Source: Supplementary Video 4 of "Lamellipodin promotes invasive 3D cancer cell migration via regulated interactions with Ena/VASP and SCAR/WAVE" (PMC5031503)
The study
The authors reduce or raise Lpd levels, or mutate Lpd, in breast cancer cells and test what this does to membrane protrusion, responses to epidermal growth factor (EGF), invasion and metastasis.

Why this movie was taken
It most likely belongs to the bath-stimulation experiments, in which MTLn3 mammary adenocarcinoma cells receive uniform 5 nM EGF and their edge is followed by time-lapse. The file has no descriptive caption. From the order of the videos (apparently control and knockdown pairs) this is probably a cell expressing Lpd-shRNA2 (reduced Lpd), but it could be the control-shRNA cell. It is a single grey-scale panel, transmitted light with a relief look like differential interference contrast; no fluorescent marker is shown. No micropipette is seen in the first and last frames. The printed clock runs from 00:00 to 10:00, taken as min:s, over 201 frames (about 3 s apart). The moment of EGF addition is not marked, and there is no scale bar.

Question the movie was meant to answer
Does the cell edge change after EGF is added, and if so when, where and by how much?

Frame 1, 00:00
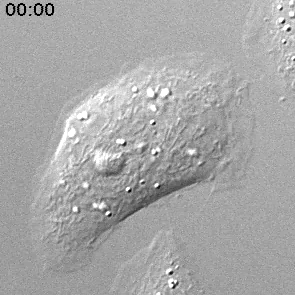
This MTLn3 mammary carcinoma cell is well spread and adherent, with a thick organelle-packed body grading into a very thin peripheral skirt where any EGF response should appear. Refractile granules, probably lipid droplets or vesicles, and short rod-like threads, probably mitochondria, fill the body; the rounded relief among them is probably a nucleolus or part of the nucleus. The skirt is faint because thin cytoplasm gives little relief contrast. It is broadest at the two ends and along the upper flank, whereas the opposite side is a smooth, concave, steep edge, the shape expected where contractile actin bundles pull between adhesions.

In work on these cells, EGF binding its receptor triggers cofilin and Arp2/3-driven actin assembly, pushing out a lamellipodium within minutes. Lpd is recruited to the membrane and links Ena/VASP proteins and the WAVE complex to the growing filaments. Uniform EGF asks whether the edge can still advance, probably here with Lpd depleted, though unlabelled optics cannot confirm that.

For now the cell looks flat and quiescent, without prominent ruffles, though one frame cannot tell a resting margin from a moving one. Since EGF addition is unmarked, this is a reference outline, not a proven unstimulated baseline. Parts of two neighbours also show thin margins for comparison.

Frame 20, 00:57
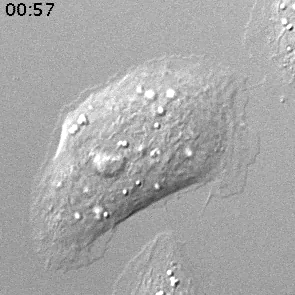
The cell is still remodelling its margin locally rather than mounting a coordinated protrusion. Over this minute the thin sheet at the broad right-hand end pushes out slightly along its middle and lower parts but draws back a little just above, leaving a stepped outline. A small lobe also widens beside the lower end of the concave edge. Such patchy gains and losses probably reflect local actin assembly competing with retrograde flow and membrane tension. The upper flank barely advances, and the concave side holds its arc, as expected if its contractile bundles stay under tension.

The margin and the fine fibres outside it look crisper while the mitochondria-like threads blur, so focus has probably moved toward the substrate; this sharpening is not evidence of ruffling. The fibres are probably retraction fibres, still anchored to the substrate. Granules shift short distances in different directions, consistent with motor transport and cytoplasmic jostling. No whole-edge EGF response is evident, but without the addition time this could be baseline or a weak early response.

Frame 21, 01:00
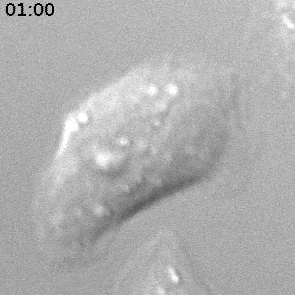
The cell itself shows no clear change in these three seconds. Its thick body, concave edge, nucleolus-like relief and larger granules stay in nearly the same arrangement, while the thin skirt, the threads and the outer fibres fade together. Both neighbours blur at the same moment, so this is a sudden loss of focus, not retraction of the skirt or loss of organelles. A real withdrawal of lamella around the whole cell would take far longer, and would not blur the granules in the cell's interior.

The jolt probably marks EGF being added to the bath. Cell-free background brightens by about 4% in the same frame, which a refocus alone would hardly do, and the paper's companion bath recording has a similar step at the same clock time. If so, the patchy gains and losses of the first minute were basal edge activity in the unstimulated cell, not a weak early response as I had left open. Receptor signalling would then only be starting, and the margin cannot be judged until focus returns.

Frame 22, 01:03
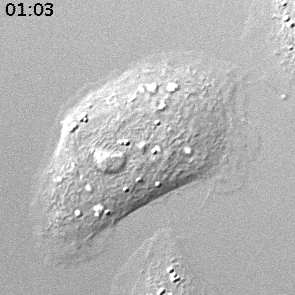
The cell comes through the disturbance structurally unchanged. Its thread-like mitochondria, sharp granules, rounded nucleolus-like body and thin skirt all reappear together within three seconds, and both neighbours sharpen at the same moment. Cells could not dismantle and rebuild these structures so quickly, which supports the earlier reading of a brief focus loss. The concave edge keeps its smooth arc, so its probable contractile bundles are still holding tension, and the faint lamella still fringes the broad right-hand end, the upper flank and the lower lobe, with no new ruffle or clear advance.

If the jolt was EGF addition, this is the best reference outline for the response. Receptors could already be binding ligand and starting to signal, but these optics cannot show that. In other work on MTLn3 cells, EGF-driven protrusion becomes obvious over roughly one to several minutes, so a still margin now says nothing yet about whether Lpd loss blunts it.

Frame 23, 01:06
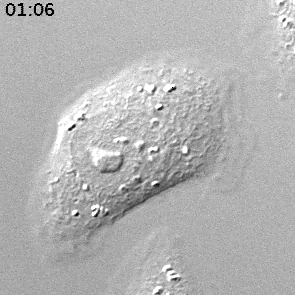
The cell has not visibly responded in these three seconds. Instead, the view has moved to a higher level within its body. The rounded body sharpens inside a smooth, granule-poor area with a faint curved boundary on its left, strengthening the reading of a large nucleolus within the nucleus. The mitochondria-like threads that crossed this area fade, so they probably lie in the thin cytoplasm beneath the nucleus, while different granules become crisp because vesicles sit at different heights.

The skirt and outer fibres dim as they would when focus leaves the substrate. Both neighbours' margins fade too, and all the cells shift slightly together, so this is neither lamellar retraction nor migration. The concave edge keeps its overall arc; its rougher, thinner look probably reflects an optical section higher up its slope, not loss of tension.

The disturbance therefore continues past 01:03, consistent with liquid addition or refocusing. The 01:03 outline remains the better reference for any EGF-driven protrusion.

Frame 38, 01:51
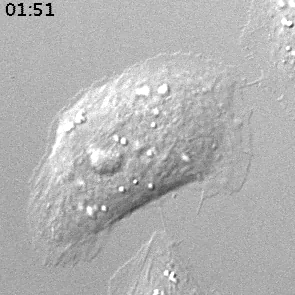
The cell is still holding its margin about 50 s after the disturbance that probably marks EGF addition, with no coordinated lamellipodium yet. Its thin skirt sharpens along the upper flank and both ends as focus settles back near the substrate, mostly by 01:30. The neighbours' margins sharpen too, so this is not new membrane. From then to 01:51, when focus is steadier, the outline barely moves, and the broad right-hand end keeps its stepped, lobed edge.

At this lower level, faint oblique ridges cross the end lobe and straight streaks run through the lower neighbour, probably basal actin bundles or membrane folds. Retraction fibres reappear beyond the edge, still apparently anchored. The concave side is again a smooth arc, supporting the view that its roughness at 01:06 was optical and its tension persists.

In other MTLn3 work, cofilin-made barbed ends peak at 60 s and Arp2/3 branching at 180 s after EGF (PMC5066228). The cell in the companion bath recording, disturbed at the same clock time, is already pushing out a wide sheet by now, so this edge starts more slowly. With one cell each and genotypes unconfirmed, Lpd loss cannot yet be blamed.

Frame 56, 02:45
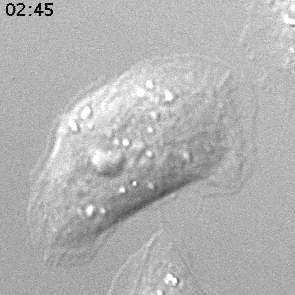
The cell now begins to spread at its upper right shoulder, about a minute after the possible EGF addition. From about 02:09 a thin sheet fills the notch between the upper flank and the broad right-hand end, reaching over ground crossed by a retraction fibre and giving that end a more continuous outline. An oblique ridge develops behind it, perhaps an early ruffle or membrane fold. Elsewhere the margin gains little, and the concave edge keeps its arc.

The timing fits EGF-driven actin assembly, but the advance is small and local, so basal protrusion remains possible; if Lpd is depleted, some protrusive capacity persists. Focus rises again late in the interval, blurring threads and neighbours, so the doubled margins and broader dark slope are not firm evidence of new layers or thickening.

Inside, granules in both upper clusters separate and regroup while the nucleolus-like body stays put, consistent with local transport or cytoplasmic flow rather than whole-cell migration.

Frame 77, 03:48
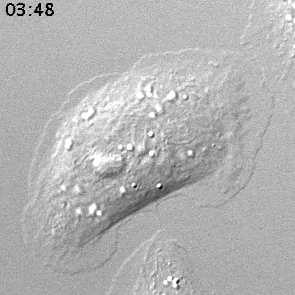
The cell is now protruding around most of its margin, as expected of a response to uniform EGF about two to three minutes after the possible addition. Thin sheets push outward along the upper left flank and the broad right-hand end, whose stepped outline rounds into a fan. The lower lobe swells, mostly after about 03:18, and by 03:48 even the concave edge carries low scallops of thin membrane. Focus has returned toward the substrate, but the lower neighbour's tip barely moves, so sharpening alone does not explain these gains.

The body and concave arc stay put, so this is spreading, not migration. The flat, smooth-edged sheets, without tall ruffles, suggest branched actin pushing outward faster than retrograde flow pulls it back. The upper flank keeps a notch between two lobes, so activity remains uneven.

This makes the 02:45 shoulder more likely the start of an EGF response than basal activity. If Lpd is depleted, remaining Arp2/3-driven assembly still supports broad protrusion; whether it is weakened needs a control.

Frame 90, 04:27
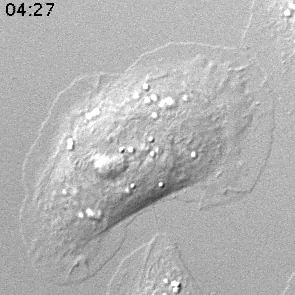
The cell is still spreading about three and a half minutes after the possible EGF addition, but its sheets are no longer smooth. Both upper-flank lobes push farther out, though the notch between them persists. The lower lobe widens beneath the concave edge, and the lower right-hand margin advances into an angular corner, so actin assembly still outpaces retrograde flow along much of the margin.

From about 04:06 to 04:15, short ridges appear behind the advancing edge: a forked fold in the lower lobe, then creases across the upper right lamella and a doubled margin at the lower right. These are probably early ruffles, where poorly anchored membrane lifts or buckles backward as actin keeps pushing. The angular corner suggests an edge stretched between adhesion points. Focus has shifted, but these local folds are more than sharpening.

The concave arc and nucleolus-like body stay put, so this remains spreading without net migration. A further neighbour's margin also enters view, as might be expected of a dish-wide stimulus.

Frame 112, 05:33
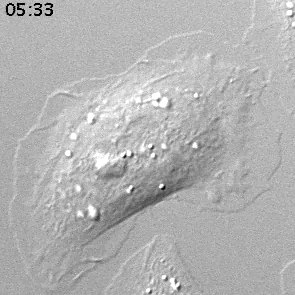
The cell is still protruding about four and a half minutes after the probable EGF addition, but its response has become a mixture of advance and drawing back. The left rim and the middle of the broad right-hand end push on, the latter by about 5% of the cell's length, and the top of the upper lobe keeps extending. The flank around the notch turns at about 05:15: the upper lobe's near side and then the left shoulder stop advancing and fold, so the notch becomes shallower because its sides sink, not because it fills.

The lower lobe instead collapses on its side beneath the concave edge. Its margin becomes wavy from about 05:12, and by 05:33 it is indented, with long folds behind it. The right-hand end's upper shoulder also withdraws behind the creases seen earlier, while its lower corner rounds slightly and then sharpens farther out. Membrane that draws back has probably failed to adhere firmly, letting retrograde flow and tension buckle it while better-anchored sheets continue outward.

Granules in the upper cluster gather more tightly, consistent with transport. The nucleolus-like body flattens as threads sharpen, which is a lower focus, and the concave arc holds. If Lpd is depleted, protrusion is evidently sustained for minutes; whether this unevenness reflects Lpd loss needs the control.

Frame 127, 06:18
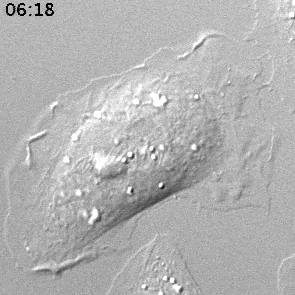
The cell's response is shifting from flat spreading to ruffling, about five minutes after the probable EGF addition. Tall ruffles appear first on the folded lower lobe: by about 05:42 to 05:48 its wavy rim has risen into a thick ridge, and the sheet beside the concave edge then shrinks toward the body. Angled ridges follow near the upper left margin from about 06:00, and by 06:12 a curved ridge marks the upper lobe. The flank between them has drawn back by about 4% of the cell's length and straightened, erasing most of the notch. Actin is probably still polymerising there, but poorly anchored membrane lifts and is carried rearward.

The far left margin still creeps outward beyond its ridges, so advance and folding coexist in one sheet. The middle of the broad right-hand end reaches its limit and starts to withdraw after about 06:00, gaining folds and squaring off at its lower corner. That corner has slid along the rim, away from the right-hand middle, so it is a moving junction between a withdrawing and an advancing edge rather than one fixed anchor. The concave arc holds. If Lpd is depleted, ruffling capacity clearly remains, but comparing its extent needs the control.

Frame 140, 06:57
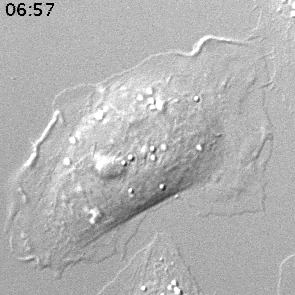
The cell is now ruffling along several stretches of its rim at once, nearly six minutes after the probable EGF addition, and individual ruffles turn over within tens of seconds. At the upper left, the angled ridge fades by about 06:30, then a longer ridge forms at 06:36 to 06:45, close to the sheet's edge. Its rebuilding suggests that actin assembly continues as membrane lifts and folds. The far left margin, which had been creeping outward, reaches its limit at about 06:20, then draws in and creases.

The broad right-hand end ruffles too: a raised ridge marks its middle margin from about 06:27 to 06:45, and that margin withdraws by about 3% of the cell's length while its squared corner keeps sliding along the rim.

Other parts still spread. A rounded lobe bulges just above the new left ridge, the notch in the upper flank largely smooths out, and the upper lobe's ridge lengthens into a continuous raised rim. The lower lobe's thick ridge subsides, leaving a thin, ragged sheet beside the concave edge, so its collapse was not final.

The concave arc holds. Granules in the upper cluster separate again, probably through transport. If Lpd is depleted, ruffle renewal persists.

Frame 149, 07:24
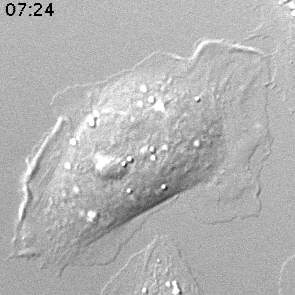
The cell's left margin is now folding back as one nearly continuous ruffle. The short ridge at the upper left lengthens down the rim while a separate fold forms below it by about 07:06 to 07:12. By 07:24 the two meet, leaving a pointed lower tip that is probably still held by an adhesion. The rim as a whole draws inward, so rearward flow and tension now outpace protrusion there. Yet a small thin loop emerges outside the ridge by 07:12 and becomes a narrow fringe, probably new lamellipodium forming at the base of the lifted sheet.

The upper lobe also pulls back slightly behind its raised rim, and the notch beside it sharpens again, so its earlier smoothing was temporary. Beneath the concave edge, by contrast, the ragged sheet fills into a smoother, continuous lamella, showing that a collapsed region can protrude again. The right-hand end splits in two: its middle keeps withdrawing, becoming wavy with an internal fold, while its lower edge creeps out.

Focus is somewhat higher, which may exaggerate the ridges but not their joining. If Lpd is depleted, cycles of protrusion and ruffling still continue more than six minutes after the probable EGF addition.

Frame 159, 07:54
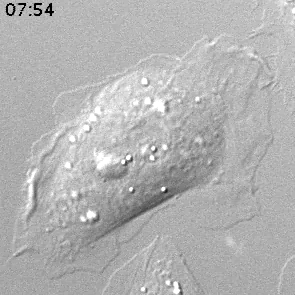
The cell is starting a new round of protrusion beneath its left ruffle. The raised ridge travels inward toward the body, and from about 07:39 its upper half flattens and fades while its lower half stays tall. Outside it, the narrow fringe widens into a scalloped sheet, strengthening the earlier reading of new lamellipodium. Retrograde flow is probably carrying the old fold rearward while actin assembles at a fresh, better-attached edge. The pointed lower tip barely moves, consistent with an adhesion there.

The upper lobe changes similarly: its continuous ridge breaks into short folds, and thin, pointed membrane extends slightly past it, partly filling the notch. The sheet beneath the concave edge spreads farther outward. The middle of the right-hand end goes the other way: its withdrawal since about 06:00 reaches about 9% of the cell's length, leaving an indentation above the lower corner, while the edge below the corner still gains a little.

Granules along the left of the nuclear region separate into a row, probably by transport. The concave arc holds. If Lpd is depleted, the edge can still replace collapsing ruffles within about 30 s, although the rate needs a control.

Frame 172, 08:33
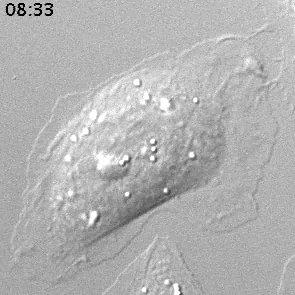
The cell is replacing its left ruffle with flat, advancing lamella more than seven minutes after the probable EGF addition. The scalloped outer sheet meets the upper left lobe by about 08:12, and the bay between them then fills, leaving a nearly smooth arc by 08:33. The tall lower ridge subsides from about 08:06 to 08:21, leaving low creases. The upper half, which I described as fading, outlasts it as a fold now well inside the edge, which fits rearward carriage while actin assembles ahead.

The upper lobe also extends, smoothing its pointed rim into a curve that reaches toward the fibres near the neighbour. A compact, thick fold stays behind there, probably a collapsed ruffle. Beneath the concave edge, the angular corner draws in and a new fold rises, so recovery is not synchronous. The right-hand end's middle reverses at about 08:00, from two minutes of withdrawal to renewed advance, showing that this stretch too can restart assembly.

The concave arc holds. If Lpd is depleted, sustained re-protrusion remains possible, but its efficiency needs the control.

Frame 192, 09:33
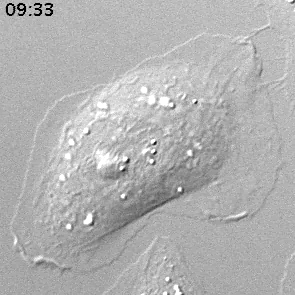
The cell still advances on some sides while other stretches fold up, about eight and a half minutes after the probable EGF addition. The upper flank's two lobes join into one nearly continuous margin, mostly by about 09:12. The right-hand end pushes out along its middle, filling the indentation above its lower corner and regaining nearly all the ground it had lost. That corner rounds off as the two edges merge, and the lower edge draws in, rising into a ridge by 09:24.

At the lower left end, a raised rim builds from about 08:54, closing the ragged border into a rounded front, but it is carried inward by 09:33. This repeats the ridge of about 05:48 at the same end some three minutes later, another round of protrusion and folding. In the upper lobe, the compact fold opens into a steep, curved ridge. The old left ruffle meanwhile nears the thick body, further supporting rearward carriage.

One granule slides along the concave edge after about 09:12, probably by motor transport. The concave arc holds. Sharper threads by 09:24 reflect lower focus. If Lpd is depleted, EGF-era protrusion has not shut down.

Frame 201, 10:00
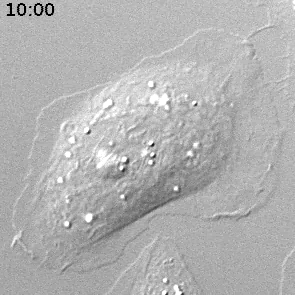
The cell ends the movie still turning its edge over, about nine minutes after the probable EGF addition. The raised rim at the lower left end subsides from about 09:42, leaving a compact fold at the left tip and a faint, broken border, so the rounded front I described was short-lived. The upper lobe's curved ridge also flattens. At the right-hand end, by contrast, the lower ridge lengthens and new folds appear up the side, just inside the margin, as if ruffling were spreading along a poorly attached sheet. Flat protrusion persists on the upper flank, where the upper left shoulder pushes into an angular corner and the upper lobe gains slightly.

The concave arc keeps its shape but has crept outward by about 2% of the cell's length since the start, mostly after about 04:00, so the thick body also spreads a little. The nucleolus-like body stays put, so the response is spreading and ruffling without net migration. It began locally, became broad within two to three minutes, then desynchronised. If Lpd is depleted, these capacities survive; any reduction needs measurement against the control.

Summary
This mammary carcinoma cell changes shape through a contest at its thin rim: actin assembly probably pushes membrane outward while retrograde flow, tension and failed adhesion draw it back or fold it up. From 00:00 to 00:57 the margin makes only small, patchy gains and losses. A disturbance at 01:00–01:06, with a lasting rise in background brightness and so probably EGF addition, leaves the cell structurally unchanged. Spreading starts locally at the upper right shoulder around 02:05–02:45, begins along the flank, left rim and lower lobe at about 03:00–03:30, and is broad by 03:48. Different stretches peak at different times, mostly between 05:00 and 06:20, then fold back; by 07:24 nearly the whole left rim is one tall ruffle, and the right-hand middle has begun a withdrawal lasting until about 08:00. New lamella replaces the left ruffle by 08:33 and the right-hand middle recovers by 09:33. At 10:00 the upper flank remains flat while the lower right ruffles. The nucleolus-like body stays put and the concave arc creeps outward only about 2% of the cell's length, so the response is spreading and ruffling without net migration.

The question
The edge does change. Local advance is visible about one minute after the probable addition and broad advance after 2–2.5 minutes. By 04:27 the upper flank, both ends and the lower lobe have gained roughly 5–10% of the cell's length; at their peaks the left rim has gained about 14% (05:55–06:20), the right-hand middle and upper lobe about 11%. Much of this is later lost, then partly regained. When and where are clear relative to the assumed addition; distances lack a scale bar, and EGF as the cause is inferred. In the companion bath recording (Supplementary Video 3), with a similar brightness step at 01:00, the cell starts advancing within about 45 s and keeps wide, mostly flat sheets to 10:00. The slower start and heavier folding here would fit Lpd loss, but one cell of each and unconfirmed genotypes cannot show it.

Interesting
1. A new lamellipodium forms outside the left ruffle (07:12–08:33) while the old fold moves inward. Assembly may restart at the ruffle's attached base. The sequence is clear, the mechanism moderately likely. Image labelled actin, Arp2/3 and paxillin in control and Lpd-depleted cells.

2. Thin membrane spreads well beyond the concave side while the thick body's arc only creeps. Contractile bundles may hold the body independently of the protruding sheet. The separation is clear, the bundles a guess. Label actin and myosin II, then cut the arc by laser or inhibit myosin.

3. Advance turns to folding at different times around the rim: the lower lobe and upper flank at about 05:00–05:15, the right-hand middle at about 06:00, the left rim by about 06:20. The lower left end folds twice, about three minutes apart (near 05:50 and 08:45). Local adhesion strength may set when a sheet buckles; signal decay or chance could also contribute. I am fairly sure of the order, unsure of the cause. Compare fibronectin densities or micropatterns, tracking adhesions and edge speed, with a medium-only addition as control.

